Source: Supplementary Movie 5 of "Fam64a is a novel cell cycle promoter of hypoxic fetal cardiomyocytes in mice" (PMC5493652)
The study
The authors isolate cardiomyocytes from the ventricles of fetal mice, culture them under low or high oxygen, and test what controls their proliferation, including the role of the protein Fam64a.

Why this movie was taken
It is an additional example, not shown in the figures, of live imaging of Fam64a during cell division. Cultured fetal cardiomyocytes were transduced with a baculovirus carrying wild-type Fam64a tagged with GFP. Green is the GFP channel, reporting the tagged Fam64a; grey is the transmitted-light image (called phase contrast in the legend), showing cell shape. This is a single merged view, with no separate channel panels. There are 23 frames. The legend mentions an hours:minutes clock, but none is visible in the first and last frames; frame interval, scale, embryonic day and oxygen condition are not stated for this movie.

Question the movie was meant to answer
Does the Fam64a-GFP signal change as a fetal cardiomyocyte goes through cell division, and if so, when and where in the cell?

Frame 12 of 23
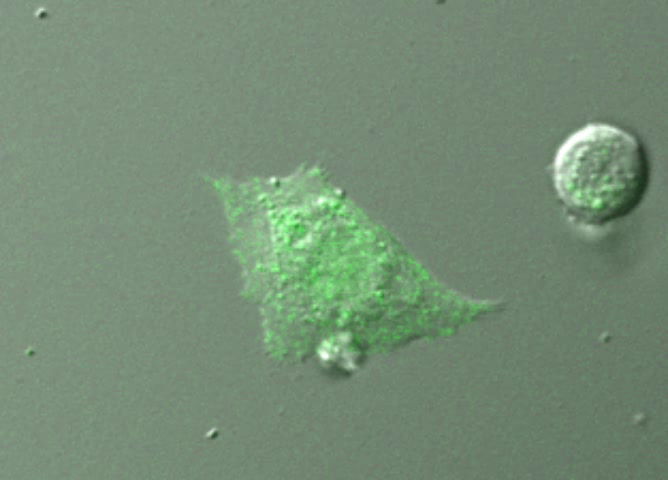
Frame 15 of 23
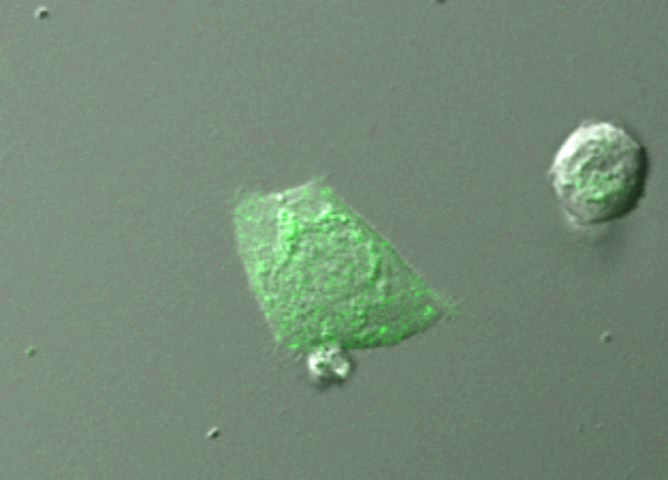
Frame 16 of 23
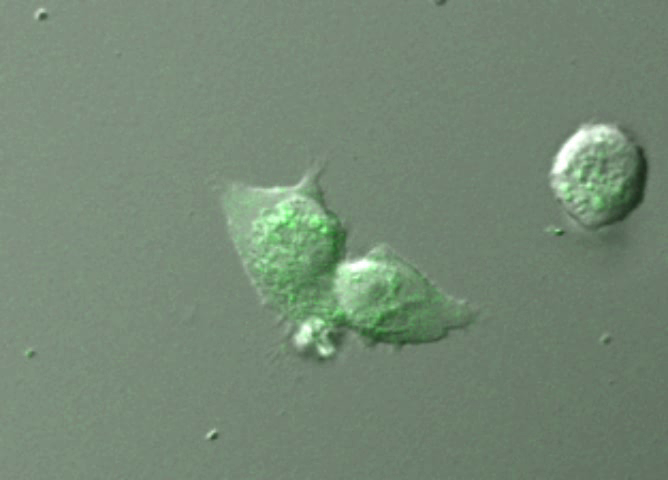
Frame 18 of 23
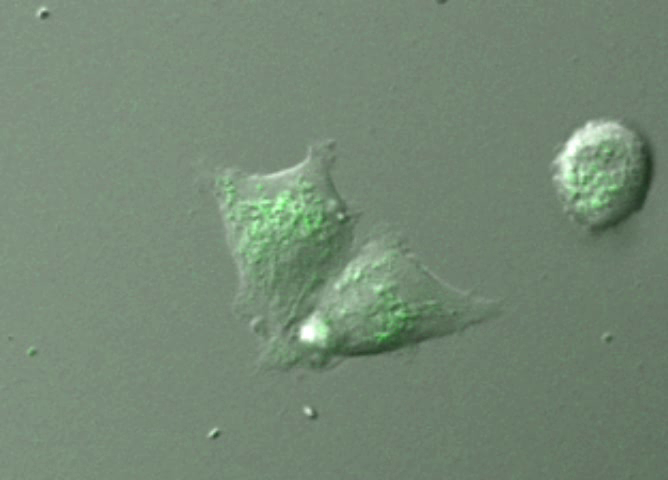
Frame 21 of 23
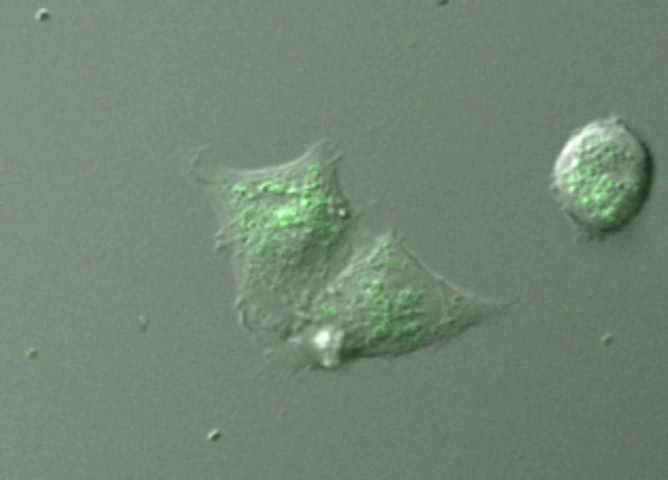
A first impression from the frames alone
Fam64a-GFP is lost in two visible steps: most between frames 15 and 16, the remaining haze by frame 17. Seen: diffuse signal is high in the undivided mother at frame 15, clearly lower but still present across both daughters and the bridge at frame 16 with a deep furrow, and down to speckles by frame 17. Neighbour speckles do not fall. Known: Fam64a is an APC/C target. Inference: destruction probably starts near anaphase but is not finished when the furrow is deep, so some substrate outlasts chromosome separation. This is the core of the study question, so it is important more than unexpected; the residual haze bears on whether loss is strictly pre-anaphase.

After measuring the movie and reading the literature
Some Fam64a signal remains as heart cell pinches
In both filmed fetal heart muscle cell divisions, a minority of the tagged Fam64a signal is still visible when the cell has begun to pinch in two, although the source paper says the signal has disappeared before the chromosomes separate.

What could not be tested comes first. No movie marks chromosomes, and a plate cannot be made out in the transmitted-light image, so anaphase cannot be dated. No movie blocks APC/C or shows the degradation-resistant mutant. My attempt to use alpha-actinin as a stable protein failed because that movie's brightness jumps.

Fam64a is a nuclear protein that the authors say disappears before anaphase in fetal heart muscle cells. The first reader saw a large fall between frames 15 and 16, with haze remaining in the pinched cell.

That is there. Whole-cell GFP is about 1,000 units in frames 12-15, then 580, 482 and a plateau near 437. Above the plateau, 25% remains at frame 16, nine standard deviations up, in the left half, furrow strip and right half. Frame 17 is marginal except in the strip. A second mask agrees, the neighbour is steady and DIC sharpness is stable. Both intervals leave a similar share, so two separate phases are not needed.

Several measurements limit this. The sum falls at least 28% from frame 1 to 11, with clipped nuclear pixels early, and rises 24% as the cell rounds, so it is not perfectly independent of shape. One small box in the right daughter shows no excess. About a hundred saturated green pixels remain at frames 15 and 16.

The second cardiomyocyte, Movie 4, also has signal in both halves when furrowed at 1:02, and none a frame later. Residue at the furrow is thus 2 of 2. But its visible signal had already fallen to 0.55 of its dispersed peak one frame before the furrow. The flat phase seen here is therefore 1 of 2, and I do not claim that loss starts at anaphase. That channel is clipped, so its dim signal is underestimated.

The fibroblast supports the paper's relative claim. It kept about 0.84 of the previous frame's signal when first furrowed, against 0.25 of the dispersed level here and about 0.11 in Movie 4. Loss does look earlier in these two cardiomyocytes than in that one fibroblast.

The authors report 17 of 17 losses before anaphase and give no trace; I can check two. Fig 6a skips the 1:02 frame, and Figs 5 and 7 and Supplementary Fig 1 time no Fam64a loss. Aurora A, half degraded about 17 minutes after anaphase onset, shows that such tails are ordinary. What is left is a small disagreement: removal may be incomplete, rather than complete, when chromosomes separate. A histone marker, z-stacks and one-minute frames would settle it.

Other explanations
(1) The f16 excess is autofluorescence or thickness of rounded daughters (about 12%). For: largest at the crowded furrow; speckles last to the end; single plane; sum rises 24% as the cell rounds, so sums are not perfectly shape-independent. Against: 9 SD above plateau and raised in all three areas. (2) Focus or optical section produces the fall (about 8%). For: confocal is one of the listed microscopes, instrument for this movie unstated; the alpha-actinin control failed. Against: steady DIC sharpness, steady neighbour, loss persists after respreading. (3) Destruction starts before anaphase and only its tail passes the furrow (compatible with the main reading; about 40% for the start time): supported by Movie 4-2 (f12-14: 1.0, 0.55, 0.11); not excluded here within the f15-16 gap. (4) Two kinetic phases: unresolved, not needed. (5) Bleaching or rescaling causes the f15-16 drop (<3%): neighbour steady then, though it fell 88 to 55 over f1-6, so slow bleaching early is possible.

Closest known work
PMC5493652 (source, opened): same protein and cells, loss dated before anaphase; left as new is only that a minority of signal reaches the furrow in 2 of 2 supplied divisions. Zhao et al. 2008 (RCS1/FAM64A in HeLa): not found to open; the source says it is degraded at mitotic exit, mainly by Cdh1. PMC2668763 (opened): nearest opened live-decay case; Aurora A, 50% degraded about 17 min after anaphase onset in control U2OS cells. Same kind of post-anaphase decline, different protein and cell; it also notes a cyclin B1 fragment often not fully degraded at anaphase. PMC9118685 (opened) and PMC5356563 (opened): FAM64A papers; passages found give no live degradation timing. PMC3585356 (abstract only): a Cdh1 substrate present in late cytokinesis.

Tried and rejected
Alpha-actinin-mCherry (Movie 3-1) as a stable-protein control: failed, brightness jumps between frames. Finding anaphase in DIC: failed. Two phases: not needed. Small smooth boxes: uneven, one against. Absolute quantities in Movie 4-2: clipped (50k, then 177k, after 463k). My earlier claims that destruction begins at anaphase, that no saturation exists and that timing is as in fibroblasts were withdrawn or narrowed.

